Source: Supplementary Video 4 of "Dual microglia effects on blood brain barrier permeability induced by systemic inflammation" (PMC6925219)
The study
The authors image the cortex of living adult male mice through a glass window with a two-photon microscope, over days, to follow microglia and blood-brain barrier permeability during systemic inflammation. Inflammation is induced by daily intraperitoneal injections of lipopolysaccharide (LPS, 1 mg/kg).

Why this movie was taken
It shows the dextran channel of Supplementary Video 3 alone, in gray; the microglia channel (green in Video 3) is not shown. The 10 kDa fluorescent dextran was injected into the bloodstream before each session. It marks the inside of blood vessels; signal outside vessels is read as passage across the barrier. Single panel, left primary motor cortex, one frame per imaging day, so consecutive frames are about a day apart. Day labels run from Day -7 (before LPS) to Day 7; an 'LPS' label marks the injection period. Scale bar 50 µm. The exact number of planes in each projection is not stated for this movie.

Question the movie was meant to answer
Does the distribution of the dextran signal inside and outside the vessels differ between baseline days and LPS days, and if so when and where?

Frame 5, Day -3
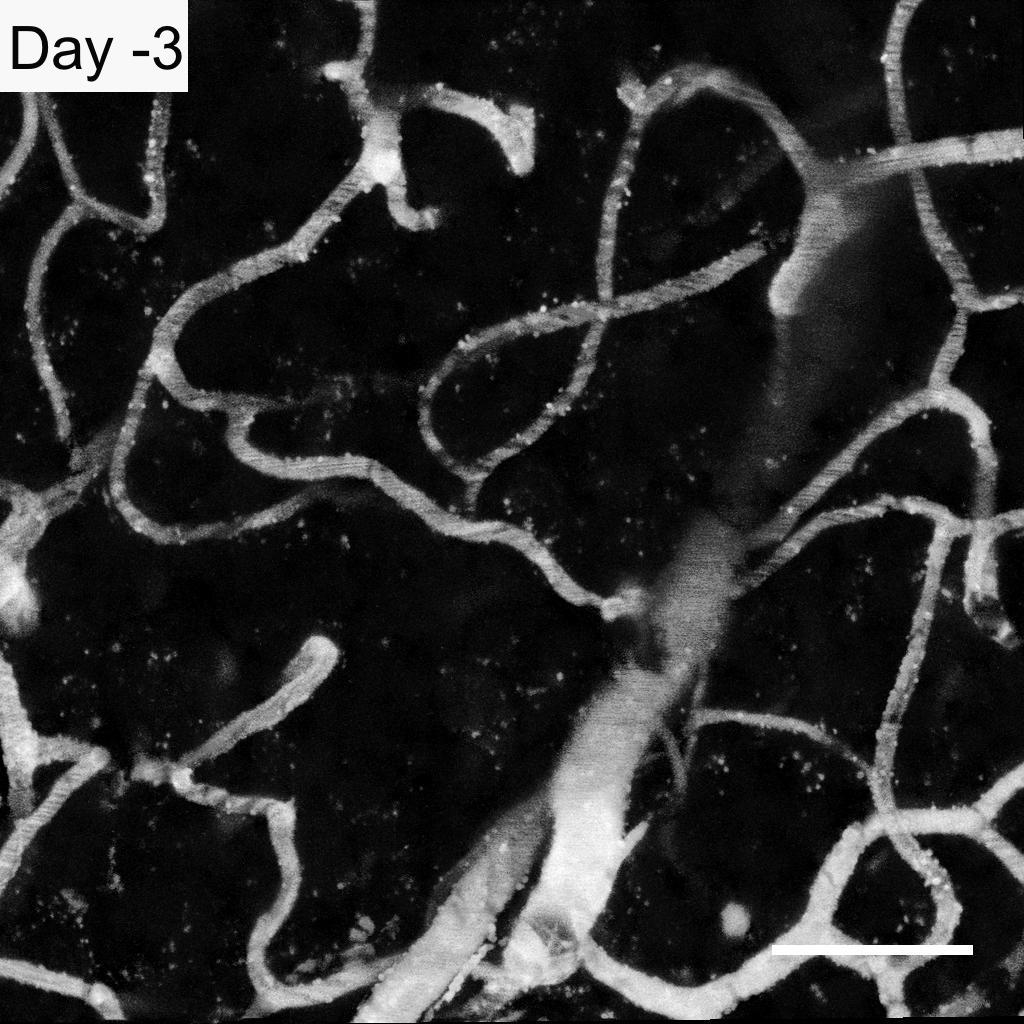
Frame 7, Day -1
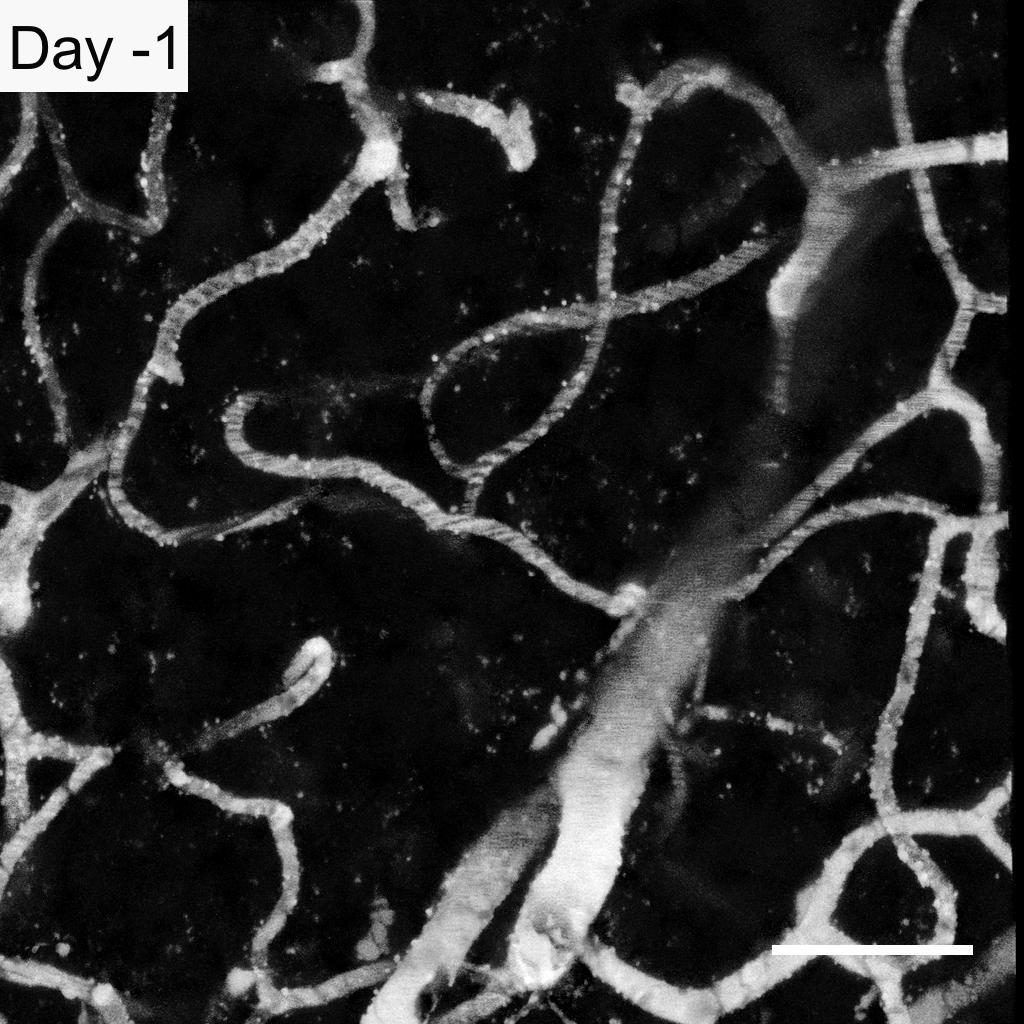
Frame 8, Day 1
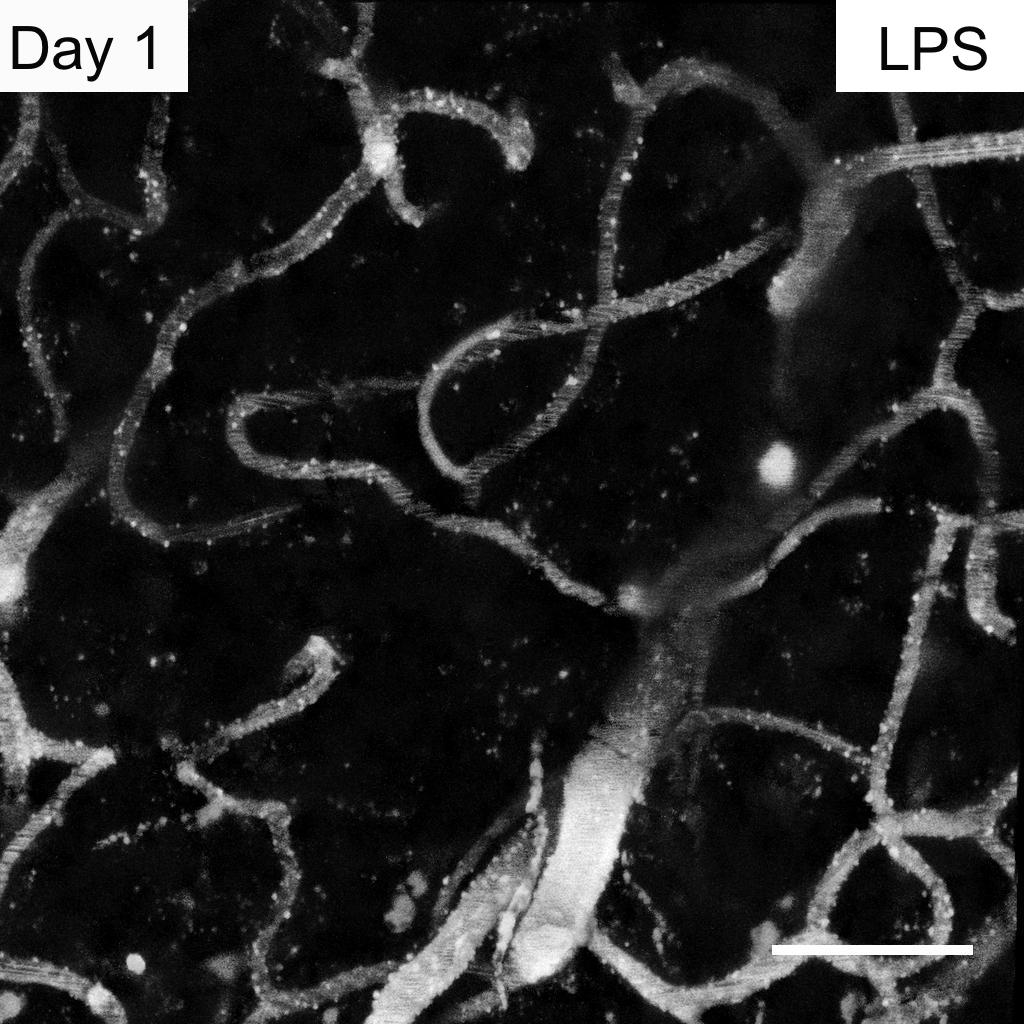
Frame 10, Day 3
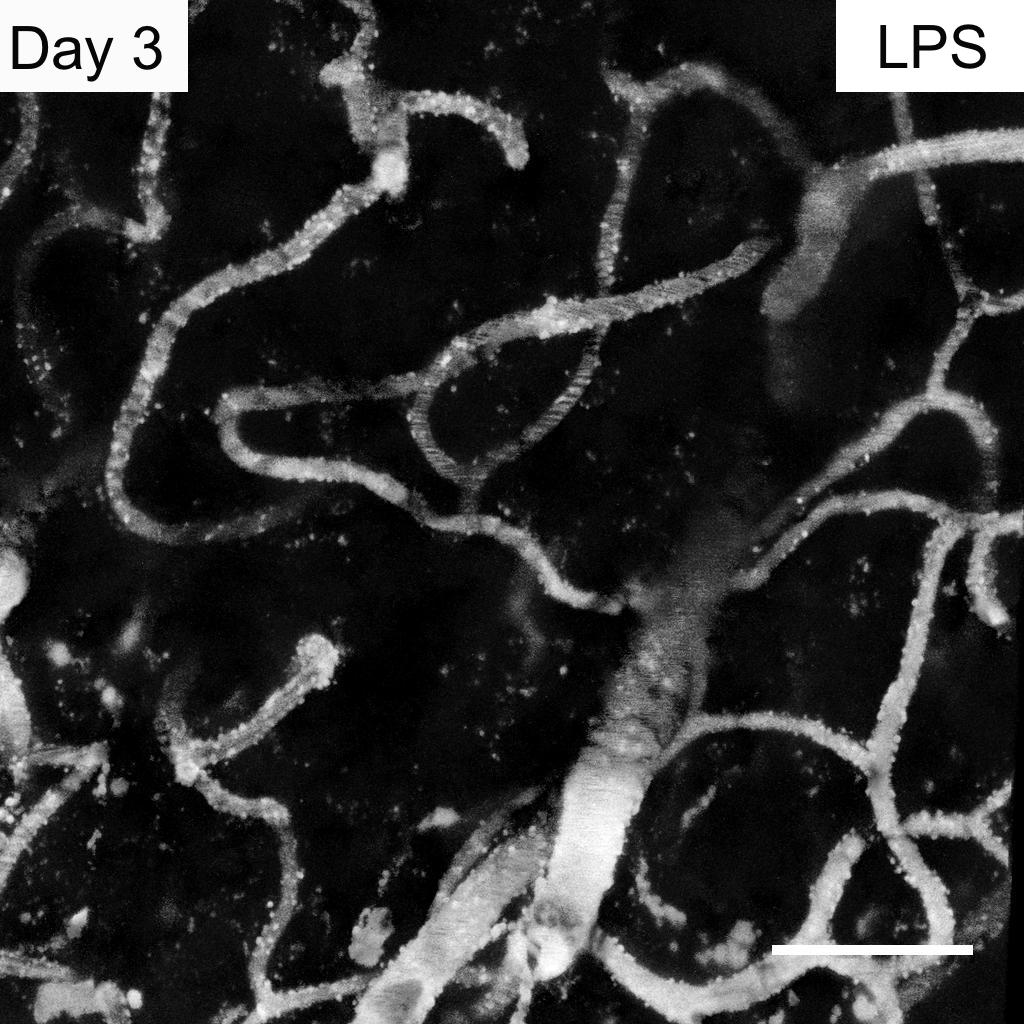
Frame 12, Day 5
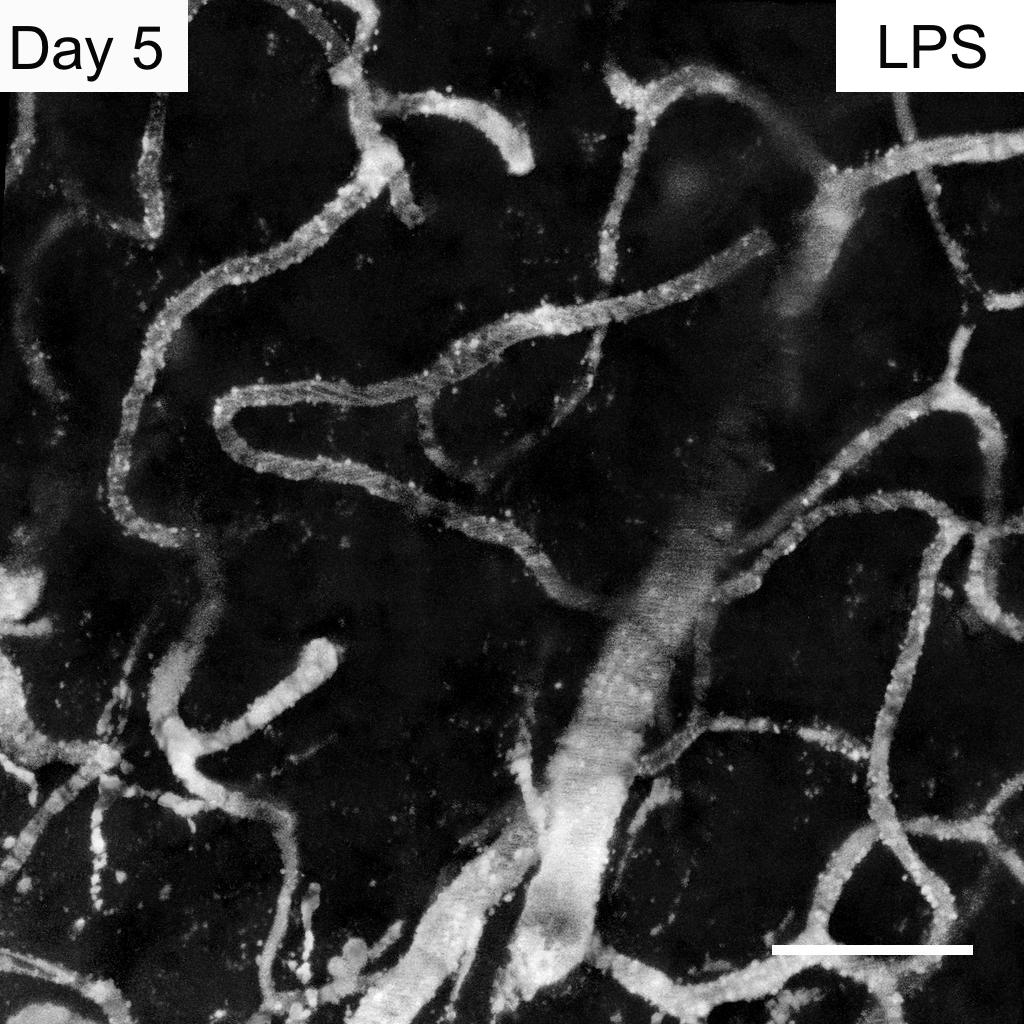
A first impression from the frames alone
One capillary link is lost before LPS, and over the next two weeks flow moves into a faint limb while a neighbouring loop regresses. Seen: the short link is filled through Day -3, cut with a blunt stub on Day -2, a spur on Day -1 and gone by Day 1. The formerly faint upper limb then becomes a wide hairpin, and the right side of the central loop thins to a fragment by Day 7. Both former ends of the link stay sharp and filled, so a depth shift is an unlikely cause of the first loss. Known: obstructed cortical capillaries can be pruned into a flowing neighbour. Inference: one loss redistributed flow, and low flow in the loop then drove a second regression. The first step predates LPS, but LPS may have hastened the second. Adult capillary rewiring followed daily from start to finish is rarely seen.

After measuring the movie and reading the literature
Capillary link lost, neighbour widens, nearby loop fades
In one mouse brain, a single tiny vessel link blocked and retracted over about three days; later one neighbouring vessel widened by more than half and part of a nearby loop emptied, but whether the first event caused the others is untested.

What is not tested comes first. Flow was not measured, no label marks the vessel wall, the z-stacks are unavailable, and there is one animal. The order of events can be seen; the causes cannot.

Cortical capillaries in adult mice sometimes block, and some are then withdrawn into the vessel they branch from. One such event seems to be caught here before LPS. Through Day -3 a 21 um link joins the left loop to the next capillary. On Day -2 it ends in a blunt 16 um stub, 8 um on Day -1, 5 um on Day 1, then nothing beyond the fork. The Day -2 stub is brighter than flowing vessels and lacks their red-cell streaks, as in a blind sac. Tissue speckles match across those days (0.50 and 0.47, against -0.09 when shifted), so a focus change is unlikely. Video 3 agrees and shows no microglial soma on the link.

The hairpin's upper limb then brightens, though depth probably contributes. Its continuation, bright throughout, goes from 3.9 to 6.2 um. In a census this is the largest widening of 37 segments, 1.69-fold against a median of 1.02, and first of 37 in Video 3; the saline maximum is 1.26 of 33. But it was also wide on Days -7 and -6, and the step comes between Days 1 and 2, just after LPS began. Redirected flow is an inference.

The right limb of the adjacent loop fades, with 38% of its path still filled on Day 7 while its stem stays full. Figure 2d shows it truncated on Day 7. Evidence against: Video 3 loses the limb by Day 2, when the main movie still shows all of it, the census did not flag it, and the speckle match there falls late. I put a true loss at about 65%, and loss caused by the earlier events at about 35%.

The sequence appeared in neither independent movie (0 of 2). The census flagged losses with saline too (1 of 33) and more in the other LPS movie (6 of 33), but plane shifts make these unusable as rates.

The passages of the paper I read do not mention any of this, and Figures 2, 3 and 7 and Supplementary Figures 1 and 4 do not show the link. Reeson and colleagues described obstruction, retraction and raised flow in neighbours; pericyte work described flow steal and regression. Only the possible chain is left as new.

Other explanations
1. Depth or projection shift. Link: about 5% (same puncta, sharp ends, retracting stub). Widening: about 10% (bright before and after, both projections). Loop: about 30%, raised after Video 3 lost it on Day 2 while the main movie kept it to Day 4. Hairpin upper-limb brightness: a shift very probably contributes.

2. LPS alone caused the widening and the loop loss. About 40%. The Day 1 to Day 2 step suits it. Against a general dilation: the median segment did not widen in either LPS field (1.02 and 0.92). A local LPS effect is not excluded. The link loss precedes LPS.

3. Microglia compressed or removed the loop. About 15%. Cells gather at the crossing from Day 3 and an amoeboid cell lies near the connector base from Day 1; overlap in a projection is not contact, and the loop had already dimmed on Days 1-2.

4. Transient stall only. Link about 5%: no refill in 8 later sessions. Loop about 20%.

5. Window or laser injury started it. About 10-15%; no leak or microglial gathering at the link on Days -3 to -1.

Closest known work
Nearest: PMC5919759 (opened in passages; Reeson 2018). Same: natural obstruction of adult mouse cortical capillaries, pinch at one end, stub on the flowing neighbour, streak-free plasma, no microglial response, raised flow in adjacent capillaries for days. Differs: no second pruning after the first in the passages read; no LPS; its timed examples are slower (6-10 and up to 31 days). Left as new: only the possible chain to a lasting widening and a second loss.

PMC9547063 (opened in passages): pericyte ablation dilates one capillary; a neighbour stalls by flow steal and some regress. Same pattern of dilated limb beside a regressing one; induced, not preceded by pruning.

PMC11406265 (opened in passages): laser injury, regression in 7-14 days, upstream constriction and reduced flow; induced, opposite flow result.

PMC11249390 (abstract opening only): capillary stalling and transit time under LPS.

PMC3419171 (abstract opening only): flow-driven pruning of loops in developing zebrafish brain.

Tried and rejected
- Depth shift as cause of the link loss: rejected.
- Microglial engulfment of the link: no soma on it.
- Hairpin upper-limb width as proof of dilation: weak, limb dim and depth-sensitive before LPS; replaced by its bright continuation.
- Video 3 as support for the loop loss: dropped, it loses the limb two or more days before the main movie.
- Automatic census as a pruning rate: unreliable. It missed the loop limb in the main movie and flagged 1 of 33 segments with saline and 6 of 33 in the other LPS movie, whose planes shift and whose red channel also shows microglia. Its width ranking was usable.
- Streak texture in the dim loop: uninformative.
- Fig. 2d as a test of the link: wrong substack.

